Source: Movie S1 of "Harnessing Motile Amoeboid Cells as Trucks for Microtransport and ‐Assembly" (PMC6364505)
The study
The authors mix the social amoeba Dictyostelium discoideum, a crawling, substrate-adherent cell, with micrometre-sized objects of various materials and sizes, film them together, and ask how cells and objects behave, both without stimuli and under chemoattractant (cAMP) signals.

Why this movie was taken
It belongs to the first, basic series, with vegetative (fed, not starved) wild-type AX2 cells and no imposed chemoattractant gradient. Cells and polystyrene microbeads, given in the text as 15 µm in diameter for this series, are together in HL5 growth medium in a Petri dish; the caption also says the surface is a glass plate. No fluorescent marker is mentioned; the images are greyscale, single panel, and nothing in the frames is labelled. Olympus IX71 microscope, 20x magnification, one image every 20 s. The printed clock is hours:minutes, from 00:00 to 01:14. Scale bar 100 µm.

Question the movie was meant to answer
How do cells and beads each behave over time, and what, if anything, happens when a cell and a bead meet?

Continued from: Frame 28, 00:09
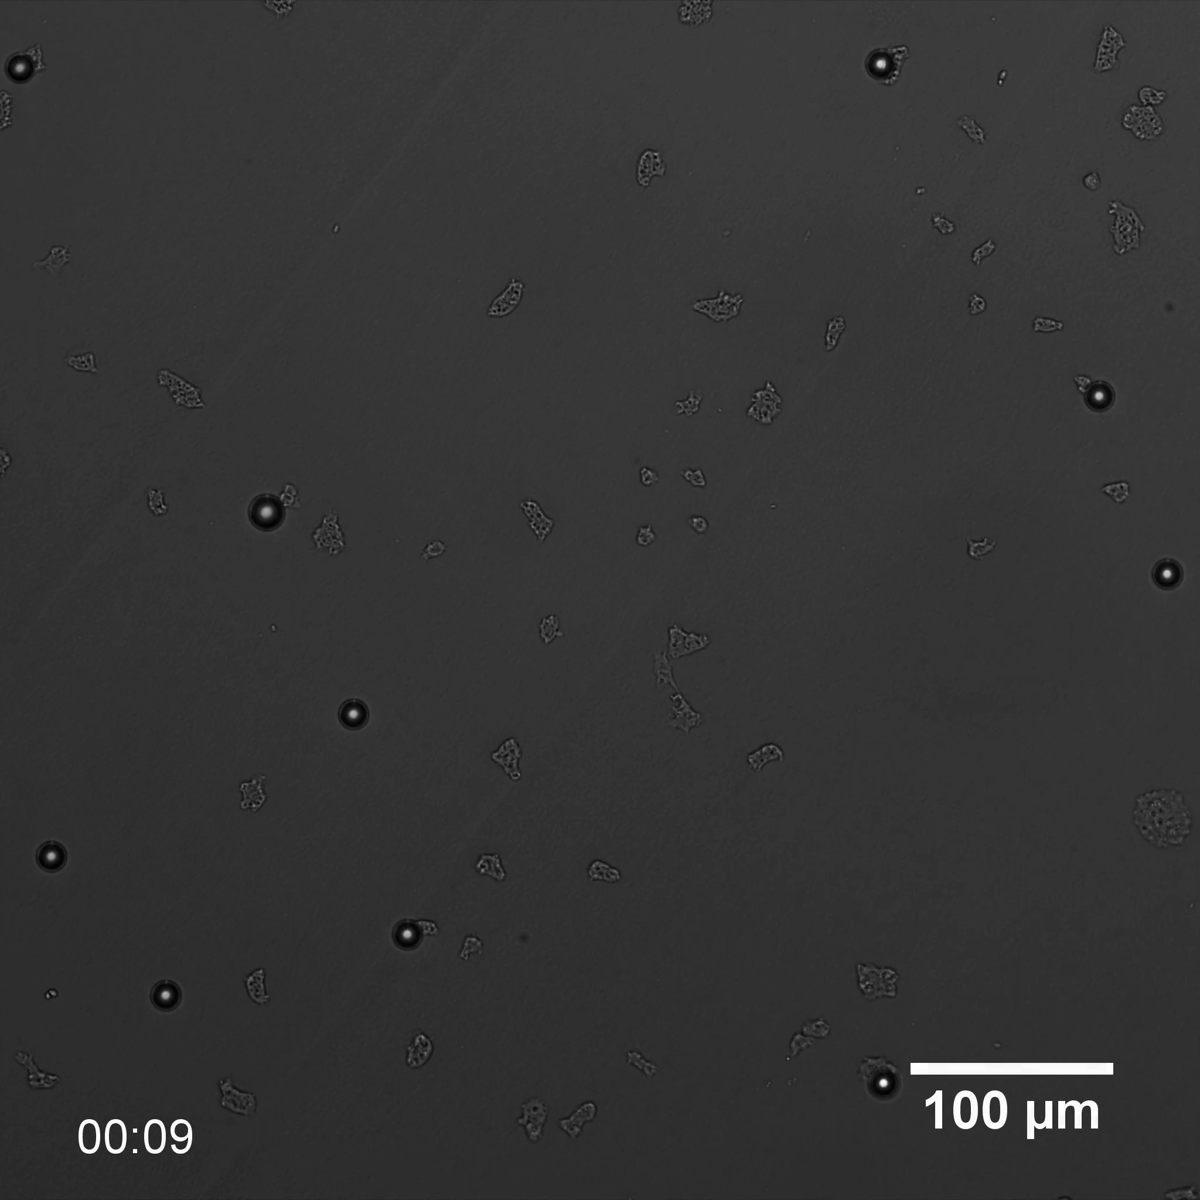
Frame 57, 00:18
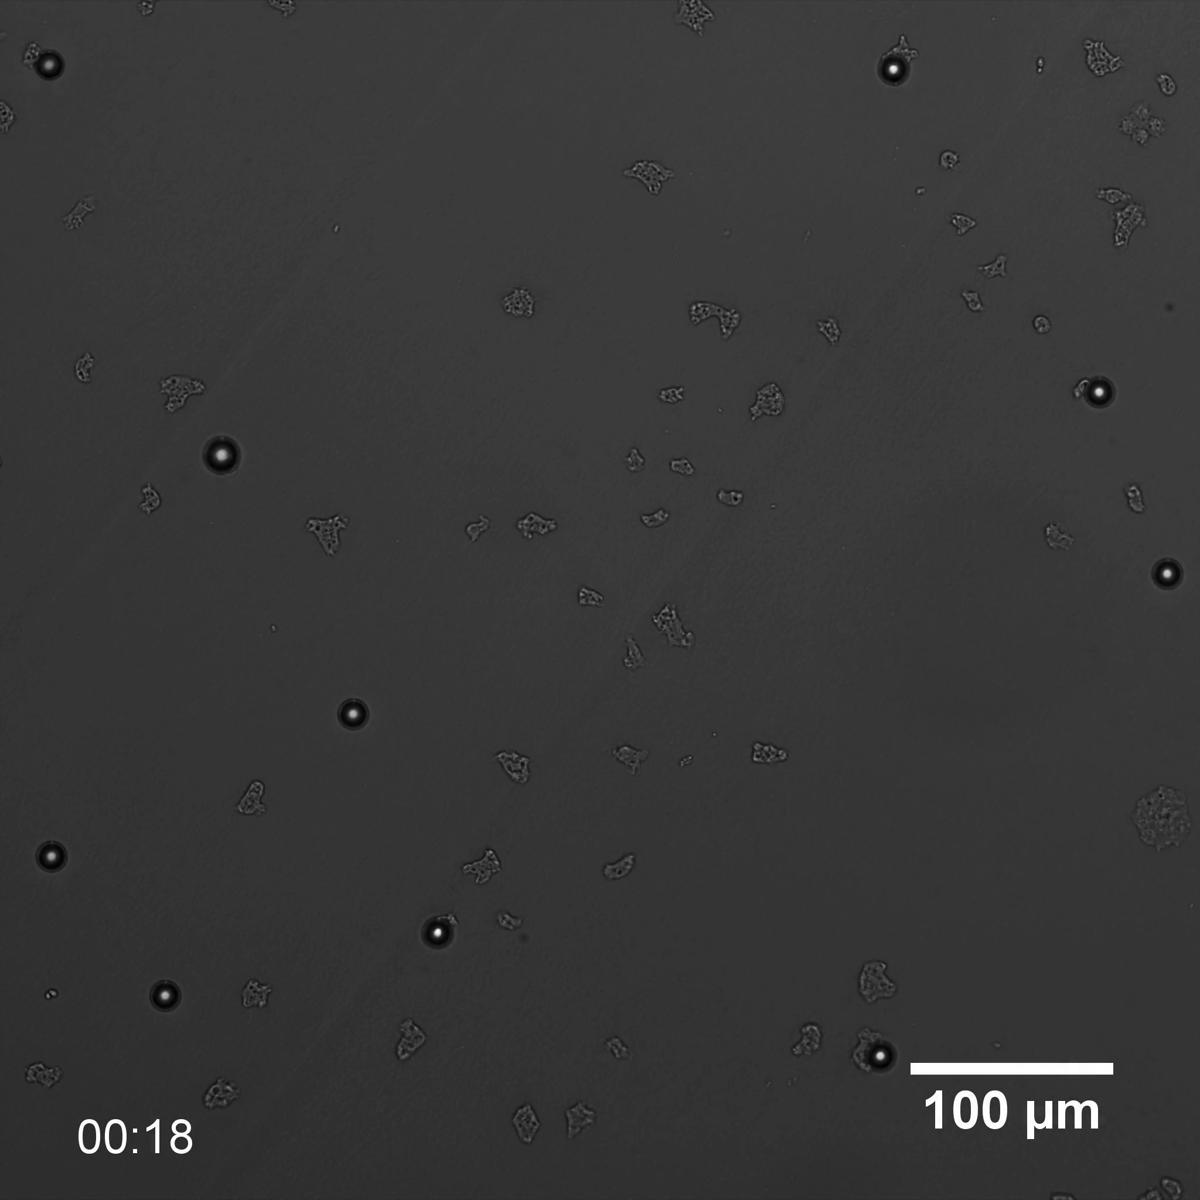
The movie now shows an amoeba apparently becoming a hidden carrier. The small cell beside the largest bead moves from its upper right to its upper left while the bead advances about 17 µm up and right until 00:13; the cell then disappears from view, yet the bead turns left and travels some 35 µm more at about 6 µm/min. That turn runs against the rightward drift of the beads seen without cells, so the cell is probably beneath it; engulfment is unproven.

Other carriers work in bursts. The lower-centre bead moves toward its cell early, stalls for minutes, then moves again; the top-left bead crosses to the other side of its cell. The bottom bead waits, then rises about 12 µm late. Grip and traction probably engage intermittently. The unaccompanied beads remain still.

In the central group, the neck stretched into a thread more than 15 µm long by 00:11 and had broken by 00:13, leaving two cells that crawl apart. A single body drawn into a long thread strongly favours fission of one cell by its own traction, though a late cytokinesis would look the same. A large upper-right cell rounded up into a disc by 00:14 and is now rosette-shaped with about four lobes, probably a multinucleate cell dividing.

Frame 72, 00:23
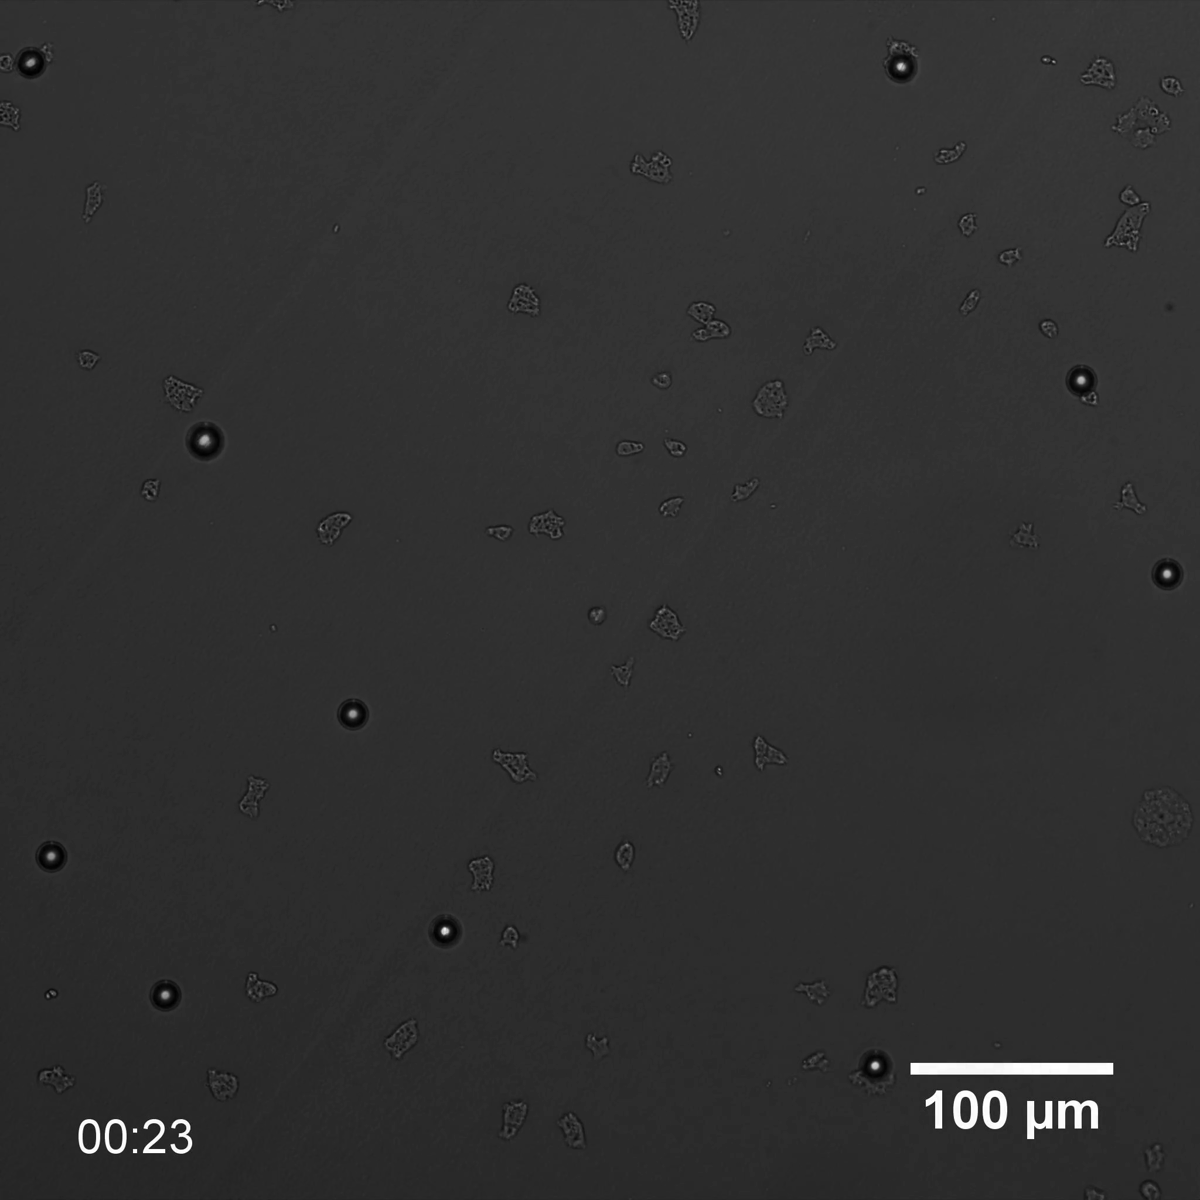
The carrier amoebae keep their beads moving, but with changing grip rather than steady hauling. The largest bead wobbles in place for about two minutes, then travels some 10 µm to the upper left with no cell in sight, consistent with a hidden carrier that repolarised. The lower-centre bead may be gaining one too: the cell at its upper edge disappears from view as the bead jitters and ends 3 to 4 µm further right. The right-hand bead moves about 10 µm, first upward and then left, ending with its cell on the opposite side. The bottom bead reverses its earlier rise by about 5 µm, ending over the upper part of its cell. Beads probably roll or are drawn across cell bodies as contacts form and release; rotation cannot be seen. Unaccompanied beads stay still.

The rosette's lobes have spread outward and flattened, and a gap is opening between them at the centre while neighbours still join at their edges; this fits several furrows cutting one multinucleate cell, though no daughter is free yet. Above the central group, an arched two-lobed body now appears as two touching bodies, possibly fission or two cells separating.

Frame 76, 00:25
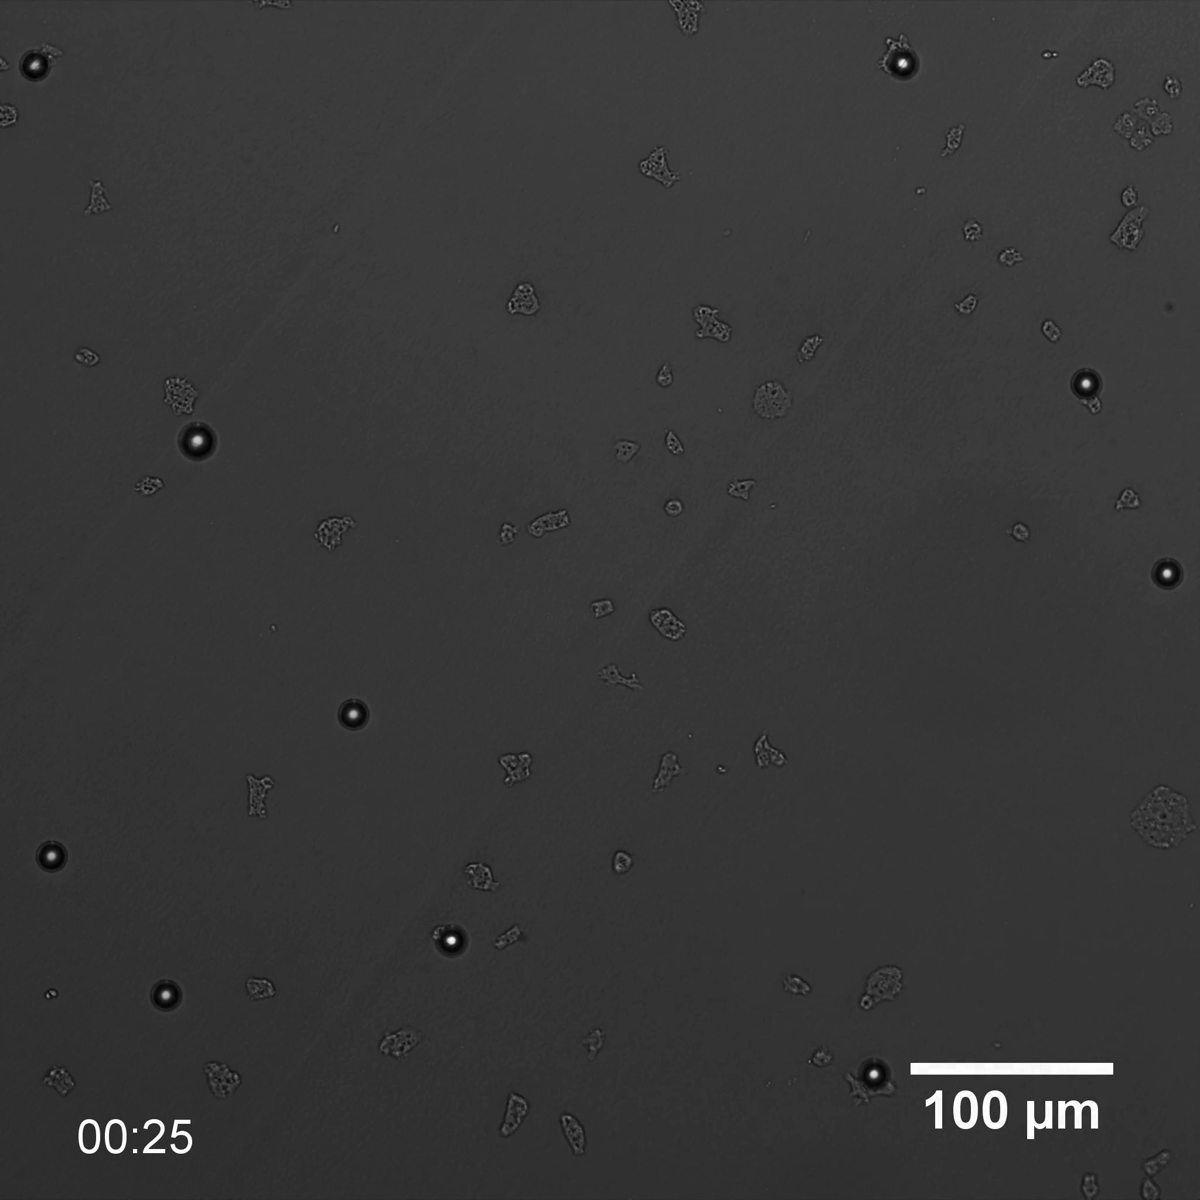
The hidden-carrier idea gains direct support: the amoeba that vanished at the lower-centre bead now shows at its upper-left edge, after the bead has moved about 5 µm down and right. The cell probably passed partly beneath it, and the bead rolled or was pushed the other way. The right-hand bead moves about 3 µm in the same direction as its cell, consistent with towing. The bottom bead sinks about 5 µm further over its cell, which spreads thin protrusions around it, while the largest bead drifts 4 µm with no carrier visible. Unaccompanied beads stay still.

The upper-right rosette has resolved into about four small bodies, strengthening the case for a multinucleate cell dividing into several daughters, though fine bridges could remain. The pair above the central group now looks closely joined again, so its separation was not complete. Above the bottom bead, a large cell extends a rounded, ring-edged lobe, possibly a macropinocytic cup. A broad cell in the upper-central group has rounded into a disc, perhaps approaching mitosis.

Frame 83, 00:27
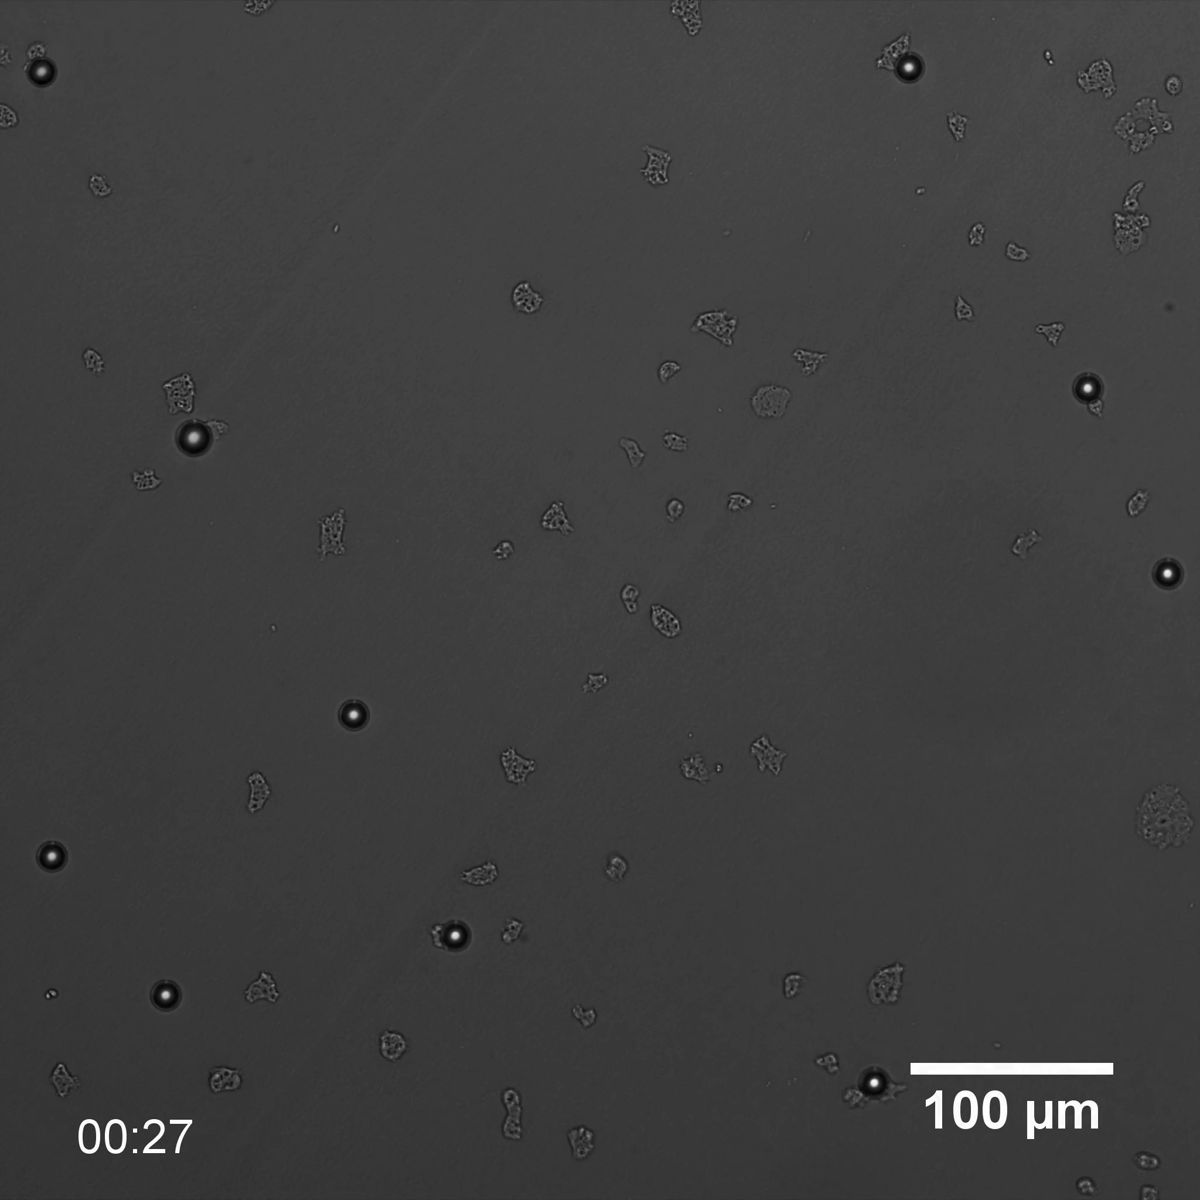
A hidden carrier has partly come out: an amoeba now shows at the upper-right edge of the largest bead, where none was visible before. That supports a cell beneath the bead and argues against engulfment. Meanwhile the bead only wobbles, ending about 2 µm away, so its carrier was not exerting a sustained pull in one direction.

At both top beads, the bead shifts about 4 µm down and right, opposite the side where its cell lies. That fits beads being pushed or rolled by spreading cells. The bottom bead sinks another 4 µm, mostly early, and cell bodies now protrude on both sides of it. Unaccompanied beads stay still.

The upper-right rosette is now a closed ring: four lobes joined edge to edge around a cell-free hole. Its bodies are still bridged rather than re-contacting, so cytokinesis is advanced but incomplete. In multinucleate Dictyostelium, furrows cut in from one side and join laterally with others before final separation (PMC7349700), which could give this shape. The pair above the central group now forms one fan-shaped outline, which favours a single deforming cell. The ring-edged lobe vanishes within about a minute, consistent with either macropinocytic closure or simple retraction. The rounded disc has a more irregular margin but has not divided.

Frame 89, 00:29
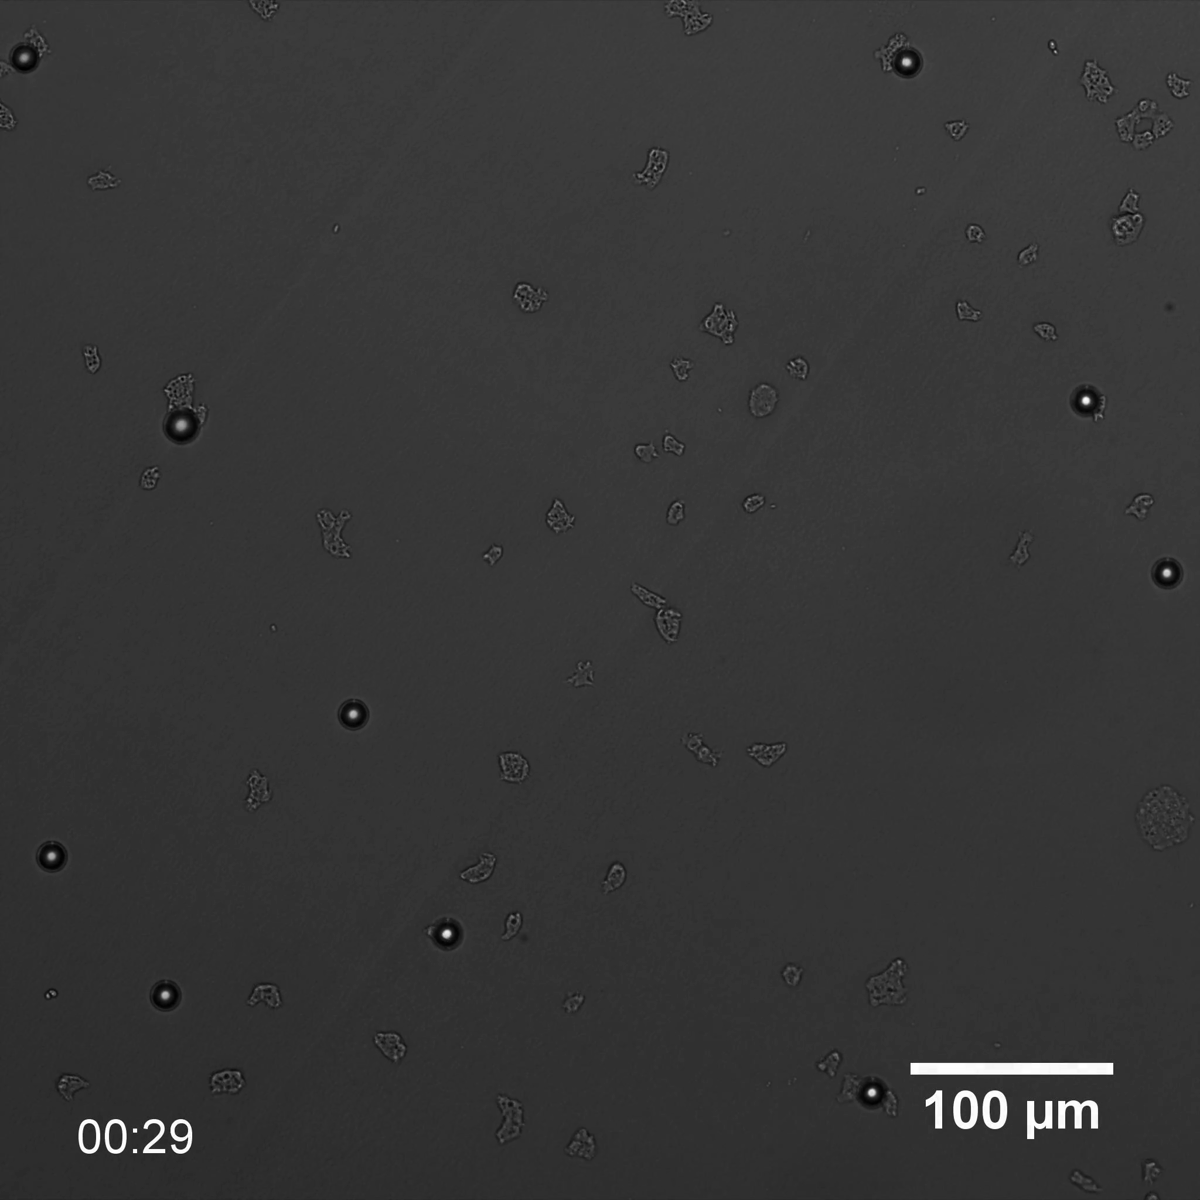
The carrier amoebae are drawing several beads back toward their own side, reversing the displacements of the last interval. The top-left bead moves steadily about 11 µm up and left, and the top-right bead about 3 µm back toward its cell. The lower-centre bead shifts about 4 µm toward its cell, which is now largely hidden beneath it, with only a small protrusion showing. Alternating push and retrieval suggests that adhesion survives while the cell protrudes, retracts or slips under the bead.

The largest bead moves about 9 µm, chiefly upward in the first 40 s and then left, until it meets the large cell above. Its small carrier stays at the upper-right edge, so the two cells may now share it. The right-hand bead moves about 6 µm down, mostly late, as its cell shifts round to its side. The bottom bead sinks 5 µm further, with cell margin on both sides. Unaccompanied beads stay still.

The rounded disc contracts into a smaller, smoother oval, still compatible with mitotic rounding but undivided. Near the bottom, a dumbbell-shaped cell broadens at its waist, showing that narrowing need not end in fission.

